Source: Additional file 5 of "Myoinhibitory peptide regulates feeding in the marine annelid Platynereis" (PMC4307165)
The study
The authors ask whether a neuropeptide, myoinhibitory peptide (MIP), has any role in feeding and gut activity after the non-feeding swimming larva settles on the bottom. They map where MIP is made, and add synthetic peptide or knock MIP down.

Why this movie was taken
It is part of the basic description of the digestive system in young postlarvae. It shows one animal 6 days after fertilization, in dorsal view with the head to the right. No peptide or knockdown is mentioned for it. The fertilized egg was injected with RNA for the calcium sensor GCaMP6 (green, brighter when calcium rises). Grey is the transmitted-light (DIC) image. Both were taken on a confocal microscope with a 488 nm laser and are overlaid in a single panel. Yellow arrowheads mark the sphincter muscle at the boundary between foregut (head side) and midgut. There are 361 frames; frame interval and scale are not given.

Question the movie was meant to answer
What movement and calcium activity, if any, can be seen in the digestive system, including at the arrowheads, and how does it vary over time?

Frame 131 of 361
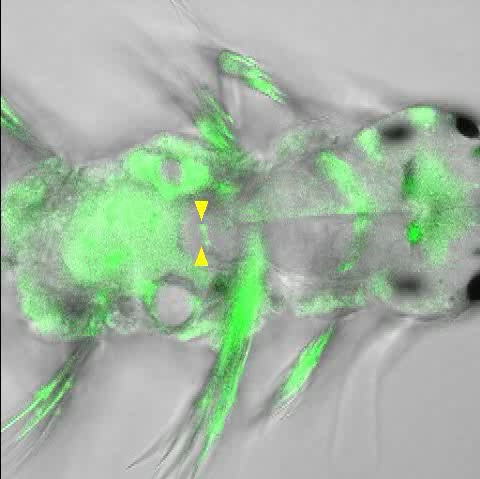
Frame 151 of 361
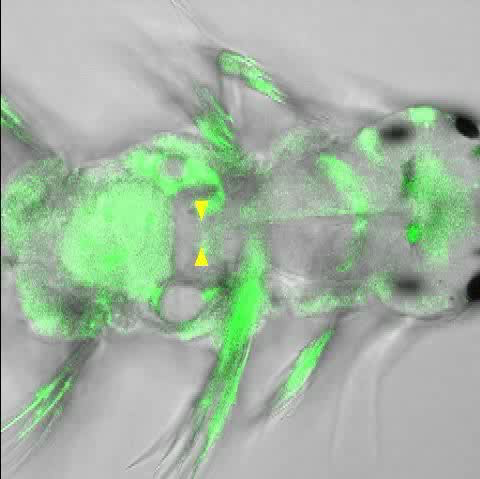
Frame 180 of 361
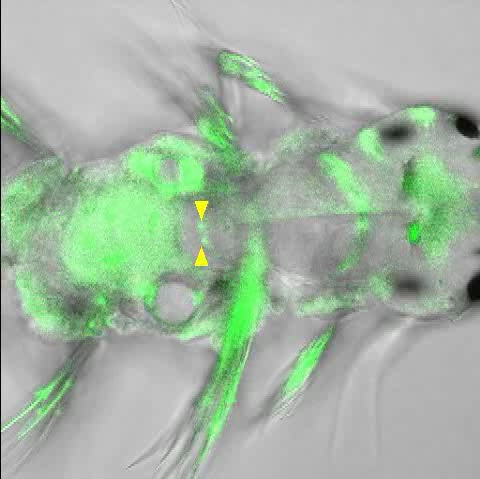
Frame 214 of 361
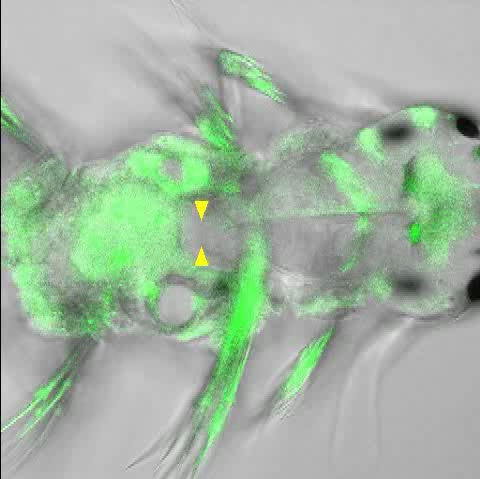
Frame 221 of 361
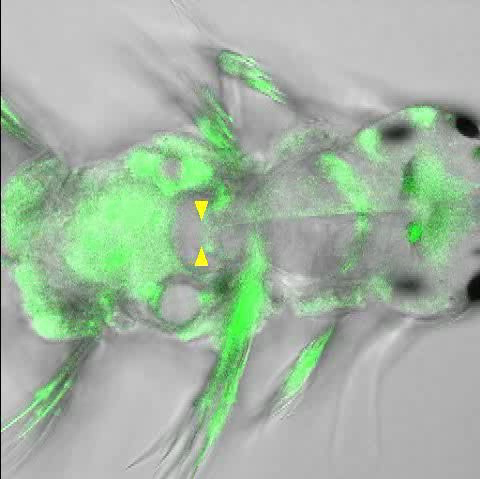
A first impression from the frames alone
Tailward foregut activity is paired each time with folding of the midgut front around the foregut's end. Seen: at 137-143 spots appear about one passage width ahead of the sphincter and move tailward. The central yolky mass flattens and draws back, and lateral tissue and the large droplet move headward. At 153-157 a bracket-shaped GCaMP6 line lies displaced toward the midgut, then the shape recovers slowly to about 176. The same pairing occurs at 40-60, 218-240 and, more weakly, 337-350. Inference: this may be a swallow-like programme in which the foregut's end telescopes into the midgut like a valve, or midgut wall muscle pulling the flanks forward. An active ring carried backward by the movement could mimic a calcium wave. The background mentions a sphincter but not a combined movement of this kind.

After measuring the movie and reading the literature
Gut front folds when throat muscle signals
In one young marine worm, all four bursts of calcium signal in the last part of the throat came with a brief folding of the front of the midgut, while nine flashes of the valve muscle alone barely moved it; what drives the folding is untested.

Two limits come first. The tests that would show cause (a calcium-insensitive marker, volume imaging, particles in the gut) cannot be run on this movie. And the one causal test available, timing, went against a foregut lead: the midgut front starts to withdraw about one frame before, or together with, the visible foregut spot.

What is seen is an association in one worm. Four times, calcium signal appears headward of the sphincter, and in 4 of 4 the front of the midgut is pushed or drawn back while a large droplet and the lateral tissue move toward the head. Three episodes are strong, with 7-12 pixels of withdrawal. The fourth, 2.2 pixels, lies within the range of the nine sphincter-only flashes, though its droplet and lateral tissue move slightly more than in any of those. Relabelling the 13 events gives p=0.011 for the front and 0.0014 for droplet and patch, but I chose the events, so this is descriptive. The reverse does not hold: four of eight droplet excursions occur without foregut signal, one of them in a head twitch. Bristles twitch just before the third episode, so a body movement may have contributed there.

The foregut spots move tailward and toward the midline in 4 of 4 episodes, and in the last they run back, as contracting tissue would. In 3 of 4 a separate transverse line then appears at the sphincter. It overlaps the spots for 1, 6 and 4 frames. A single ring carried tailward therefore fits poorly, but plane changes could imitate two sites.

A second animal, in DIC only, shows withdrawal of the midgut front that I accept in three of six detected runs; one shows a broad foregut end in the midgut mouth. It carries no calcium signal, so it supports the movement and not the pairing. Two other movies cannot resolve the site.

The likeliest account is one coordinated contraction of the foregut-midgut junction. Whether foregut or midgut muscle pulls is open. "Swallow" and "valve" are untested, since no contents are seen to pass.

The source paper reports regular sphincter contractions in this movie, and neither its text nor Figs 1, 2 and 4 describe the two event types or the folding. The nearest opened work describes smooth gut muscle and peristalsis in the same species. My searches were limited. What may be new is a detail of ordinary gut movement: foregut signal and folding occur together, distinct from sphincter-only flashes.

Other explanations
1. Midgut wall or longitudinal muscle pulls the flanks, foregut signal accompanying or secondary. For: front moves no later than the spot; droplet and flanks go headward; four of eight droplet excursions occur without foregut signal. Against: foregut signal present in 4 of 4 episodes. About 35%, overlapping with the coordinated account.
2. One active ring merely carried tailward. For: the spots move and, in episode 4, return. Against: line coexists with spots for 1, 6 and 4 frames and sits 15-20 px tailward. Plane changes could mimic coexistence. About 15% for the whole event.
3. Tissue moving through the focal plane. For: some of the lateral brightening is green tissue moving in; flow in the foregut DIC had inconsistent signs. Against: front and droplet move in opposite directions. About 10%.
4. Body or head movement. For: bristle twitch and droplet creep just before episode 3; the twitch at 301 moves the droplet with no sweep. Against: eye and bristles still in the other three. About 5%.
5. Compression or drift. <2%.

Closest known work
Nearest opened: PMC5167519. Same: Platynereis gut muscle; smooth muscle in posterior foregut, midgut and hindgut; gut peristalsis from 6 dpf, shown in juveniles to persist under Brefeldin A. Different: no foregut-sphincter-midgut sequence in the passages read. Left as new: the association, in one animal, between headward foregut signal and midgut-front folding, distinct from sphincter-only flashes.
PMC4307165 (opened, source): regular sphincter contractions, peristalsis; coupling not described.
PMC13241245 (opened): Glycera oesophagus and intestinal retractor muscles in proboscis movement; static micro-CT, no calcium.
PMC8821699 (abstract only): zebrafish larval gut calcium waves around a bolus.
PMC2933646 (abstract only): Drosophila larval midgut-junction peristalsis.
Oesophageal valves projecting into the midgut are textbook insect anatomy (established knowledge, not tested here).

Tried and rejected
Against my reading: automatic onset detection was inconsistent and crashed at the last episode (foregut signal 46 v front 40 in episode 1; no spot onset found; droplet 211 v signal 218 in episode 3), so lead/lag is unresolved; direct reading puts the front slightly first. Fourth episode not separable by front movement and has no line. Four of eight droplet excursions lack foregut signal. Optical flow inside the foregut gave inconsistent signs. Rejected methods: fixed 14-frame windows, contaminated by the next event; colour-only kymograph, limited by chroma blocks; first droplet tracker, saturated at 8 px; first kymograph script crashed. In my earlier version I called the event foregut-led (65%) and said bristles moved <0.3 px; both are corrected here.

